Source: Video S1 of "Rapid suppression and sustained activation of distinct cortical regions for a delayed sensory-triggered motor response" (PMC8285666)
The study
Head-restrained mice receive a brief deflection of the right C2 whisker and must wait for a tone before licking for water. The authors use calcium imaging, electrophysiology and optogenetics to study cortical activity in this task before and after whisker training.

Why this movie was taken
It is part of the wide-field description of the task. It shows novice mice (pretrained with light and tone only) in hit trials (whisker stimulus given, lick in the response window). Transgenic mice express the red calcium indicator RCaMP in cortical pyramidal neurons, imaged through the intact skull over the left dorsal cortex. Colour is ΔF/F0, from -0.5% to +1.5%, averaged over 62 sessions from seven mice. Green lines: Allen atlas area borders; +: bregma. Scale bar 1 mm. One frame per 10 ms, played 2.5 times slower. Printed time is from visual cue onset (0 ms, 200 ms light); whisker stimulus at 1000 ms (10 ms), tone at 2000 ms (200 ms), then a 1 s response window from tone onset. The trial period is printed too.

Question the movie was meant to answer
Where and when does activity in dorsal cortex change during the trial in novice mice, if at all?

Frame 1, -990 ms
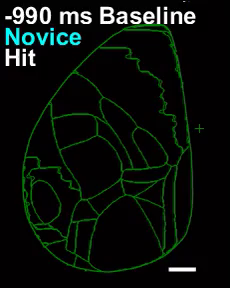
The left dorsal cortex of the mouse is filmed here from visual areas at the back, through somatosensory cortex, to motor and frontal areas at the front, with retrosplenial cortex along the midline. Pyramidal neurons, the excitatory output cells of these areas, carry RCaMP, which brightens when spiking and synaptic drive let calcium in. Each point pools many cell bodies, dendrites and axons, and calcium outlasts the spikes by far, so onsets are more informative than decays.

From other work, a deflection of the right C2 whisker travels through brainstem and thalamus to the left barrel cortex, then to secondary somatosensory and whisker motor cortex; frontal and tongue-jaw motor areas help plan and drive licking. The trial will test light, whisker, delay, tone and licking in turn. These novices know the light and tone but have not been trained on the whisker, so the whisker response should be mainly sensory, with licking probably driven by the tone.

Almost a second before the light, every area sits at zero ΔF/F0. The study's expert and no-lick movies open with the same perfectly flat frame, so it probably reflects how the movies were made and does not show that the cortex is quiet. Ongoing activity surely continues; it is absorbed into F0 or, not being locked to the trial, averages out across 62 sessions.

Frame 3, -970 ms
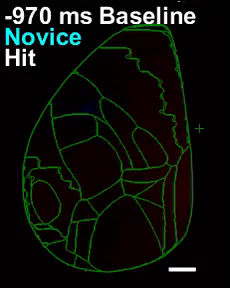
The cortex is still at rest with no stimulus to drive it, and no area makes a clear response. Medial frontal and retrosplenial areas lie barely above zero ΔF/F0, at about 0.04 to 0.07%, while mouth somatosensory cortex stays within about 0.01% of it. These values are close to the bottom of the -0.5 to +1.5% scale. The opening frame carried no information, so their appearance within 20 ms should not be read as an onset.

They probably reflect spontaneous activity that 62 sessions do not fully average away, perhaps with some residual blood-volume signal near the midline vessels. Either way, an unevenness of a few hundredths of a percent is the floor against which the light and whisker responses should be judged.

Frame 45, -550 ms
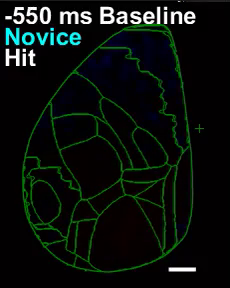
Frontal and motor cortex settle slightly while the mouse waits with no stimulus. The faint medial frontal and retrosplenial rise wanes over about 400 ms, so it behaves as the top of a slow drift rather than as an event. A shallow dip, first in mouth somatosensory cortex and then in anterolateral motor cortex, covers most of the frontal areas by now, at only one or two hundredths of a percent. Barrel and visual cortex stay near zero ΔF/F0, with no local onset anywhere.

This pace would fit calcium decaying after earlier activity, or a slow blood-volume change. The frontal and mouth bias suggests orofacial and postural movement is dying down before the trial, but that is a guess, as no behaviour is shown. If F0 is the baseline mean, a gentle decline would itself read as slightly positive early and slightly negative late, so the dip need not mean active inhibition.

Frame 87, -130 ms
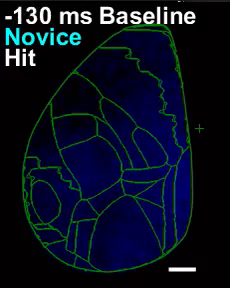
Still without a stimulus, the cortex drifts slightly below its reference level, and the dip is now widespread rather than mainly frontal. Barrel and visual cortex, near zero before, fall along with medial motor and retrosplenial cortex, where the dip is deepest. The fall is uneven: most areas are down by about -410 ms, partly recover by -200 ms and dip again by -130 ms, whereas mouth somatosensory and anterolateral frontal cortex return to zero or just above it before dimming slightly.

A shift shared by so many areas, with no focal start, points to a global influence, probably a change in arousal or synchronised ongoing activity, or blood volume altering the fluorescence. It gives no sign of anticipation of the light or of inhibition in a particular area. The orofacial settling suggested earlier now looks less likely, because the mouth area is among the least depressed. The light response must be judged against this slightly negative, fluctuating baseline.

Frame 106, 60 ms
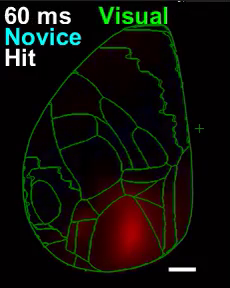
The visual cortex now answers the light. Primary visual cortex (V1) is still near or slightly below zero ΔF/F0 at 30 ms, then rises steeply by 60 ms, far above the baseline drift. That delay fits the time phototransduction and relay through the retina and visual thalamus are known to take, before V1 pyramidal cells fire and load with calcium. The response peaks in medial V1 rather than filling it; since medial V1 maps the peripheral field of the opposite eye, the light probably falls there.

Lateral visual areas form a weaker, separate patch, with a fainter rise in anteromedial visual, posterior parietal and retrosplenial cortex. V1 projections and higher-order visual thalamus could drive these, though scatter through the skull spreads some V1 signal, and their order is not resolved here.

The widespread dip is also lifting. Anterolateral frontal cortex is already at or just above zero at light onset, too early for a visual response, so its faint rise is probably continuing drift. Barrel cortex merely returns to zero.

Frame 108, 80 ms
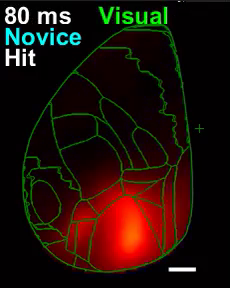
Visual cortex is still loading with calcium while the light stays on. The V1 response climbs steeply through 70 and 80 ms, to around the middle of the ΔF/F0 scale, and its peak stays in medial V1. A peak that grows in place fits one retinotopic group of pyramidal cells under sustained thalamic drive, rather than a wave crossing the area. RCaMP sums successive spikes, so the climb does not require firing itself to keep rising.

Lateral visual areas strengthen in parallel around their own maximum, separated from V1's peak by a dimmer band. That supports real activation there, probably through V1 projections and higher-order thalamus. The anterior and medial visual belt and retrosplenial cortex also rise, but the belt grades smoothly from V1, so scattered light may contribute.

The signal reaches the posterior edge of barrel cortex while its centre stays near zero, so this is probably visual spillover. Medial motor and frontal cortex only drift back to zero or barely above, with no clear light response yet.

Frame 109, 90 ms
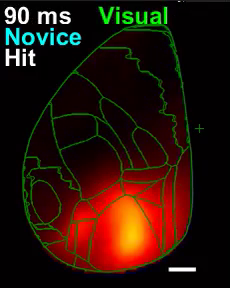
V1 pyramidal cells are still loading with calcium and the climb has not slowed: within 10 ms the peak rises to about two thirds of the way up the ΔF/F0 scale, without moving. Blood-volume responses usually take several hundred milliseconds, so this speed points to neuronal calcium. The strongest response is elongated from posterior V1 toward its anterior tip. Because that axis maps elevation in mouse V1, the light probably drives a tall strip of the peripheral field, as a diffuse source would.

Lateral visual areas keep their own maximum but gain less than V1, fitting weaker or more dispersed drive. Anteromedial and posteromedial visual areas and retrosplenial cortex brighten too, still grading from V1. Signal now slightly overshoots the posterior atlas border, so scatter or imperfect alignment contributes to the spread. Central barrel cortex and most of frontal cortex stay near zero. However, a narrow strip of medial secondary motor cortex beside the midline, level with bregma, reaches about 0.1%, the first hint that the light engages the cortex in front of the visual and retrosplenial areas.

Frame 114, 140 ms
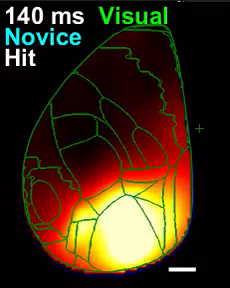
The light response now recruits the medial network beyond visual cortex while V1 keeps loading with calcium. V1's core reaches the top of the ΔF/F0 scale by about 110 ms, and most of V1 sits there by 140 ms. This widening need not be a wave: weaker flanks of a fixed peak reach the ceiling later, and clipping hides whether the core has levelled off. Lateral visual areas still form their own maximum, and the anteromedial and posteromedial areas climb steeply.

Retrosplenial cortex rises strongly, and the faint strip along the midline in medial secondary motor cortex, first visible around 80-90 ms, strengthens to about 0.3%, probably including signal from cingulate cortex. Scatter from V1 alone fits this poorly, because central barrel cortex lies closer to V1 yet gains only about 0.1%. Known visual and retrosplenial projections to these medial areas offer a likely route, perhaps serving orienting or alerting to the familiar light. Anterolateral frontal cortex barely changes, so there is no clear sign of lick-related activity.

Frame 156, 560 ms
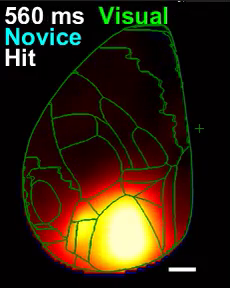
The visual response crests some 60 to 80 ms after the light goes off and then decays, fastest along the midline. Between 210 and 280 ms nearly all of visual cortex is at the top of the ΔF/F0 scale, while retrosplenial and weaker medial secondary motor signals peak at 260-280 ms. With the light off, pyramidal cells lose most of their drive and calcium clears over hundreds of milliseconds. V1 shrinks back to its elongated medial core, still at the ceiling at 560 ms, supporting a fixed peak rather than a travelling wave.

Visual cortex does not decay smoothly, however. Lateral V1 and the lateral visual areas stop falling at about 470-490 ms, and lateral V1 climbs slightly again, from 1.15 to 1.24%, by 530-560 ms; the study's other trial types show the same shoulder. Clearance alone cannot raise the signal, so visual neurons probably fire a second, late wave in the dark. In awake mice V1 neurons are known to depolarise again 0.4 to 2 s after a flash [PMC4537103].

Retrosplenial cortex falls to about 0.1-0.2%, so its firing probably ends sooner or is suppressed, although blood volume near the midline could exaggerate the drop. Medial motor cortex is close to baseline by about 490 ms, so the light leaves no sustained frontal activity. Central barrel cortex never exceeds about 0.16%, probably scatter or weak spread.

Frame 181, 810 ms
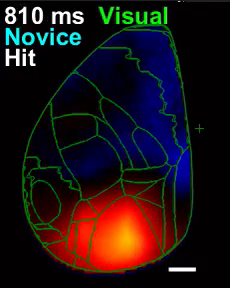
Visual cortex is now losing its calcium signal steadily in the dark, while much of the cortex in front of it sinks below reference. V1's core leaves the ceiling by about 690 ms and falls to about two thirds of the scale by 810 ms. It shrinks in place and the lateral visual areas fade in parallel, with no further shoulder, as expected if the late firing has largely subsided and calcium is clearing.

The dip appears first in medial frontal cortex by 600-640 ms, then in anterior retrosplenial cortex, where it becomes deepest. By 730-810 ms it reaches hindlimb somatosensory, lateral motor and barrel cortex, while trunk cortex is still just above zero and mouth somatosensory cortex stays near it. Reduced firing while the mouse waits is possible, but the slow, broad onset also fits delayed blood-volume absorption or a change in arousal. The whisker stimulus is still to come, so its response will start from a depressed barrel cortex beside a lingering visual signal.

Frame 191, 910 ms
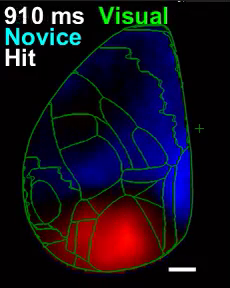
Visual cortex keeps clearing calcium in the dark, and the dip around it deepens just before the whisker stimulus. V1's core falls from about two thirds to about two fifths of the scale in 100 ms without moving, and the lateral visual areas fade with it, with no renewed activation. This fits pyramidal firing having largely ended, although the spreading dip may add to the apparent decay.

Retrosplenial cortex becomes the most depressed area, at nearly -0.2%, a little over a third of the way to the bottom of the scale, and its dip extends backward beside the visual areas. Trunk somatosensory and posterior parietal cortex slip below zero, barrel cortex sinks further and the auditory region dims slightly. Fading scattered visual signal could unmask part of this posterior spread. Retrosplenial suppression is possible, but blood volume, especially near the large midline vessels, is an equally good explanation.

Medial frontal cortex eases briefly around 860 ms and dips again, while mouth somatosensory cortex stays near zero. No barrel or motor area shows a rise that would suggest anticipation of the whisker.

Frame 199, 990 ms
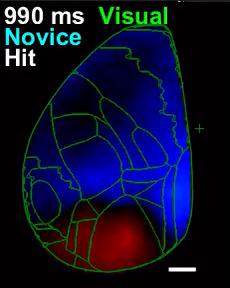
The cortex reaches the whisker stimulus in a lowered, still-falling state, with none of the imaged areas rising in anticipation. V1's core keeps dimming in place to a low positive value. The anteromedial visual belt and V1's anterior tip slip from weakly positive to below zero, while lateral visual areas fade in parallel. Passive calcium clearance alone should level off near reference, so this undershoot suggests that a negative component lies over the fading visual signal.

That component deepens in retrosplenial, posterior parietal and posterior barrel cortex together, and is still strongest in retrosplenial cortex, just beyond -0.2%. Medial frontal cortex recovers slightly before dipping again, and mouth somatosensory cortex, long near zero, now begins to dim. Dilation of vessels some 800 ms after the light could absorb fluorescence this way, but reduced firing or lower arousal remains possible. Any whisker response should therefore be read as a rapid upturn in barrel cortex, even if it starts below zero.

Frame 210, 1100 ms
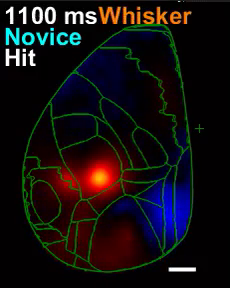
The whisker deflection now drives barrel cortex. Pyramidal cells there show no response at 1010 ms, but a small focus in posterior barrel cortex, probably the C2 column, turns upward at 1020 ms and is above zero ΔF/F0 by 1030 ms. It climbs steeply to 1080 ms, then nearly levels off, as expected after a 10 ms stimulus. The short delay fits the fast relay through brainstem and thalamus. The peak stays fixed; its surround probably combines spread to neighbouring columns with scatter.

Secondary somatosensory cortex forms a weaker, separate lateral lobe by 1030-1040 ms. Barrel input could recruit it, though so short a lag also fits its known direct thalamic input. Frontal cortex follows: a faint local maximum appears from about 1040-1060 ms near 1 mm in front of and 1.3 mm lateral to bregma, close to where barrel axons are known to end in whisker motor cortex [PMC9187120]. It gains about 0.16% but starts from the dip, so it ends only just above zero.

The wider dip lifts within tens of milliseconds, too fast for vascular recovery alone, suggesting weak distributed excitation or arousal. Posterior retrosplenial cortex stays depressed, V1 keeps fading, and lateral frontal cortex remains slightly below zero, without a lick-related rise.

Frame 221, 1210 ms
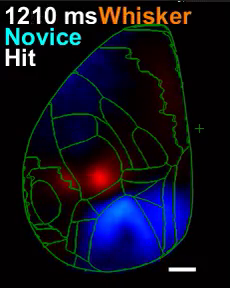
Barrel cortex is now coming down from its whisker response. The presumed C2 focus holds near its peak until about 1120 ms, then dims in place, with secondary somatosensory cortex fading in parallel. The brief deflection is over and recruited inhibition probably curtails firing, leaving calcium to clear. A faint rise along medial secondary motor cortex persists meanwhile, supporting weak recruitment there. Lateral frontal and mouth somatosensory cortex sink slightly, so no lick-related rise has begun.

Visual cortex changes most: a dip starting in anterior V1 closes around the fading core, and by 1210 ms anterior V1 is near -0.3%, a little over half way to the bottom of the scale and deeper than retrosplenial cortex. The core falls last, probably because residual calcium offsets the dip there. Whisker input may contribute: barrel cortex is known to suppress visual responses through local inhibition, chiefly in anterior V1 [PMC11003985]. However, V1's anterior tip was already negative before the deflection, and the dip comes about a second after the light, when vessel dilation can lower fluorescence, so that is at least as likely. Anterior retrosplenial cortex returns to zero, so the dips do not share one time course.

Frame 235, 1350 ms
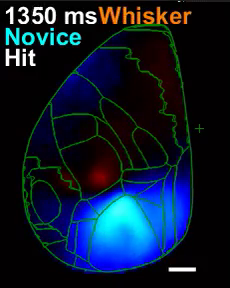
Visual cortex falls well below reference while barrel cortex clears the calcium from its whisker response. The V1 dip deepens steadily and is strongest in anterior V1, which goes from about -0.3 to -0.4%. The former light-driven core, only slightly below zero at 1210 ms, becomes clearly negative too, so passive calcium clearance cannot be the whole explanation. The dip also strengthens in lateral visual, posterior parietal and retrosplenial cortex, and reaches auditory cortex faintly. This smooth course, over a second after light onset, favours vessel dilation absorbing fluorescence, as suspected for the decline after brief visual stimuli in other wide-field work [PMC5218535], although suppressed firing may contribute.

The presumed C2 focus and secondary somatosensory cortex dim in place to a weak remnant, suggesting no sustained whisker activity in the delay, though the encroaching dip could exaggerate the loss. Medial secondary motor cortex stays barely above zero, so it outlasts the sensory peak only weakly. Lateral frontal cortex remains slightly negative, without visible lick preparation; mouth somatosensory cortex stays just below zero.

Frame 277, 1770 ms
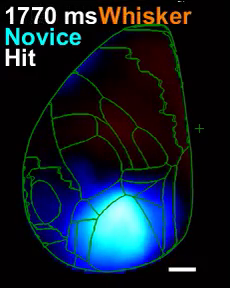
The delay passes without sustained whisker activity: the presumed C2 focus and secondary somatosensory cortex lose their last positive signal by about 1560 ms. A dip begins lateral to that focus around 1420 ms and then covers most of posterior barrel cortex. This resembles V1, where the dip also closed in around residual calcium. Delayed vessel dilation after the whisker response could explain it, although spread from visual cortex or local inhibition remains possible.

V1's dip engulfs its former light-driven core and deepens until about 1630 ms, when anterior V1 nears the bottom of the scale, then changes little. A trough about 1.5 s after light onset further favours a vascular contribution. Retrosplenial cortex meanwhile recovers toward zero along the midline, so no single global signal drives both.

Medial motor, limb and mouth somatosensory cortex edge just above zero as the anterolateral frontal dip retreats. This broad, faint rise could reflect drift, arousal or small movements; it shows no clear focus of lick preparation before the tone.

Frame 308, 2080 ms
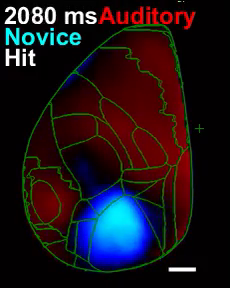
The tone now drives auditory cortex, and within about 80 ms lifts activity across much of the dorsal cortex in a back-to-front order. Auditory cortex is still near or just below zero ΔF/F0 at 2030 ms, turns up at 2040 ms and forms a distinct positive focus by 2080 ms, fitting a fast thalamic relay followed by calcium loading. The anteromedial and posteromedial visual areas rise with it, and retrosplenial cortex by 2050 ms; retrosplenial cortex stands higher, but partly because slow drift had already raised it, and auditory cortex gains more. Primary motor, forelimb and anterior secondary motor areas step up only around 2080 ms.

Scatter from auditory cortex cannot explain the distant midline rise, so a wider alerting or orienting signal to the familiar go cue is likely. In the study's novice trials without a lick, auditory cortex gains as much by this time and retrosplenial cortex over half as much, so most of this first step belongs to the sound rather than to licking.

The medial and lateral visual belts lose their dips fastest, probably because new excitation adds onto the persisting negative component. V1 itself and posterior barrel cortex ease only slightly so far. Anterolateral frontal cortex rises weakly, its lateral edge still near zero, with no focal lick-related activity yet.

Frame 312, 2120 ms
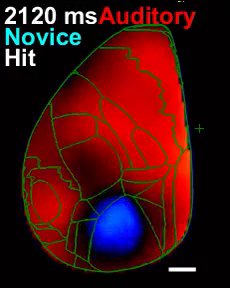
The tone response is turning into a broad medial activation, probably combining alerting with the start of lick commands. Auditory cortex keeps loading with calcium, but retrosplenial cortex climbs faster and extends its lead by 2120 ms. Medial secondary motor cortex, primary motor cortex and the limb and trunk areas brighten steeply. They joined some 10 to 40 ms after auditory cortex, yet most now climb faster than it does, which fits a parallel drive better than simple spread. A go cue is known to reach motor cortex from the midbrain through the thalamus to release licking [PMC8990337]; neuromodulatory drive could add to it.

The motor rise grades laterally across frontal cortex, including the expected lick-planning territory, but forms no separate tongue-jaw focus. Licking or its preparation probably adds to it: in the study's novice trials without a lick, auditory cortex gains about four fifths as much by this time, but frontal, motor and forelimb areas well under half. Alerting or early orofacial movement could still account for part of that difference.

Posterior barrel cortex turns weakly positive without a C2 focus, and lateral visual areas reach roughly zero. V1's dip shrinks by a third to a half within 40 ms; such speed supports tone-related excitation added onto a lingering, probably vascular, negative component.

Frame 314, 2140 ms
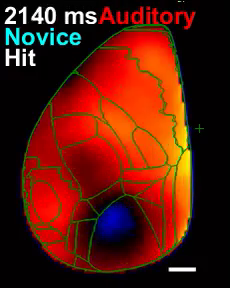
The cortex is now moving from a tone response into what looks like movement-related drive, because midline, motor and limb areas outpace auditory cortex. Retrosplenial cortex leads, strongest at its anterior end near bregma, and the adjoining strip of medial secondary motor cortex follows closely. Auditory cortex still gains calcium, but more slowly.

Within the frontal rise, a faint local maximum now appears in anterior secondary motor cortex, roughly 2.5 mm in front of bregma and 1.5 mm lateral. That matches the known anterolateral motor area for lick planning, so the featureless gradient noted at 2120 ms is acquiring some structure; the far lateral frontal edge lags at about 0.3%, a third of the medial level. Limb somatosensory cortex brightens strongly with primary motor cortex, probably through motor commands and early postural movement, though alerting could contribute. Mouth somatosensory cortex gains less, so lick feedback is not clearly dominant.

Barrel cortex rises weakly without a C2 focus. V1's dip shrinks to a shallow anterolateral remnant as excitation offsets it.

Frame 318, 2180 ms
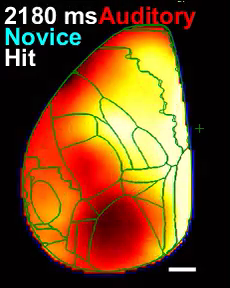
Cortical activity now surges around the motor, limb and midline areas, fitting lick execution with its postural movements more than a sound response. Retrosplenial cortex reaches the top of the ΔF/F0 scale by about 2170 ms and the adjoining medial motor strip by 2180 ms, so clipping hides their further growth. Forelimb somatosensory cortex forms its own maximum by 2160 ms and nears the ceiling by 2180 ms. This focus, with the hindlimb area close behind, suggests real sensorimotor recruitment rather than scatter from the midline.

The anterior secondary motor maximum strengthens in place, supporting engagement of the lick-planning area. Nose and medial mouth somatosensory areas now climb well above baseline, perhaps from early orofacial feedback, while the lateral frontal edge lags. Mouth cortex barely rises by this time in the study's novice trials without a lick, so its rise here probably does belong to licking. Auditory cortex reaches only about 60% of the scale although the tone continues.

Barrel cortex still lacks a C2 focus. V1 has crossed zero and climbed to about a fifth to a quarter of the scale, but remains the lowest area, consistent with broad excitation offsetting its lingering negative component.

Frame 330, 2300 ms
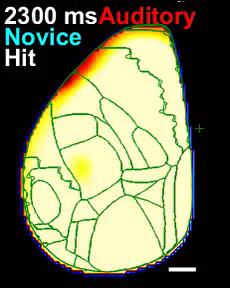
Nearly the whole dorsal cortex is now strongly active, as known for licking and the facial and body movements and arousal that accompany it, though reward could also contribute. Pyramidal cells reach the ΔF/F0 ceiling first across medial motor and limb areas, by about 2200-2220 ms, then in nose and medial mouth somatosensory cortex by about 2240-2260 ms. Visual areas follow by about 2260-2280 ms and auditory cortex by about 2280 ms. The lick-planning maximum merges into this plateau, so clipping hides which area is strongest.

V1 climbs from about a quarter of the scale to the ceiling in 80 ms without new light. Such speed indicates neuronal calcium, probably movement or arousal input, although scattered light may add to it; in other work, sound-evoked activity in mouse V1 is predicted by small body movements [PMC9905016]. V1 fills inward from its medial and posterior sides and overtakes lateral barrel cortex, which keeps the last small trough; weaker drive or a lingering vascular dip could explain that. The far lateral frontal edge and the adjoining lateral mouth area rise least, possibly because imaging at the curved margin is poorer.

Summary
Pyramidal cells across dorsal cortex relay each cue to sensory areas and then join activity around movement; RCaMP reports their calcium, which outlasts spiking. Before the light, cortex only drifts slightly. V1 and lateral visual areas respond by 60 ms, and retrosplenial and medial frontal cortex join by 60-90 ms. The medial signal peaks at 260-280 ms and is nearly gone by 560 ms, while visual cortex decays more slowly, with a late shoulder at 490-560 ms. A dip spreads ahead of visual cortex from about 600 ms.

The whisker deflection drives the presumed C2 region of barrel cortex by 1030 ms, secondary somatosensory cortex by 1030-1040 ms and, faintly, the whisker motor region by 1040-1100 ms. Barrel signal is lost by about 1560 ms, while V1 sinks to a deep trough. The tone activates auditory cortex at 2040 ms, retrosplenial cortex at 2050 ms and motor and forelimb areas around 2080 ms. Motor, midline and limb areas then outpace auditory cortex, and nearly all areas saturate by 2300 ms, probably through licking, associated movements and arousal. Most stay at the ceiling to the end of the trial.

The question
Activity in these novices does change, first in the cortex matching each cue, then almost everywhere after the tone. The movie answers this clearly for the main responses: visual (60-140 ms), barrel and secondary somatosensory (1030-1100 ms), auditory and medial (2040-2080 ms), and widespread (2180-2300 ms). The delay shows no sustained whisker signal and no clear frontal lick preparation (1350-1770 ms), in line with spike recordings that find little delay activity in novices [PMC9187120].

It answers only partly for weak or negative changes. Blood volume may cause the dips, averaging hides variation between sessions, and clipping hides the late ranking of areas. This movie alone cannot separate tone, alerting and motor contributions. The study's novice trials without a lick help: by 2080 ms auditory cortex gains equally, but by 2180 ms midline and frontal areas gain only about a third to a half as much, and mouth cortex almost nothing. Alerting and reward remain mixed with movement. Nothing here tests training effects.

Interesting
V1 falls far below reference by about 1630 ms, and its trough persists at 1770 ms. The same trough appears in novice trials without a lick, so it does not depend on licking. Delayed vessel dilation is suspected after brief visual stimuli elsewhere [PMC5218535], and whisker input can suppress anterior V1 through barrel cortex [PMC11003985]. The few spike-recording sites over visual cortex in the study's novices also dip late in the delay, but so do sites over barrel cortex. I favour a vascular contribution, with moderate confidence. Light-only trials, hemodynamic correction and more V1 spike recordings would separate these.

Retrosplenial cortex dips by 910 ms, recovers while V1 is deepest, then outpaces auditory cortex by 2120 ms. Without a lick it still responds to the tone, at about half the size, so the tone response is not purely movement; a role linking the go cue to alerting or movement is a guess. Body video and silencing it briefly would test this.

Lateral barrel cortex keeps a small trough at 2300 ms, near its delay-period dip (1770 ms). It almost fills by 2450 ms, then deepens again to about 0.8% by 3000 ms, when auditory cortex falls too. Weaker movement drive, local inhibition or lingering blood volume could explain it; confidence is low. Matched trials without a whisker stimulus, plus recordings from inhibitory and pyramidal cells there, would show whether the whisker leaves this mark.

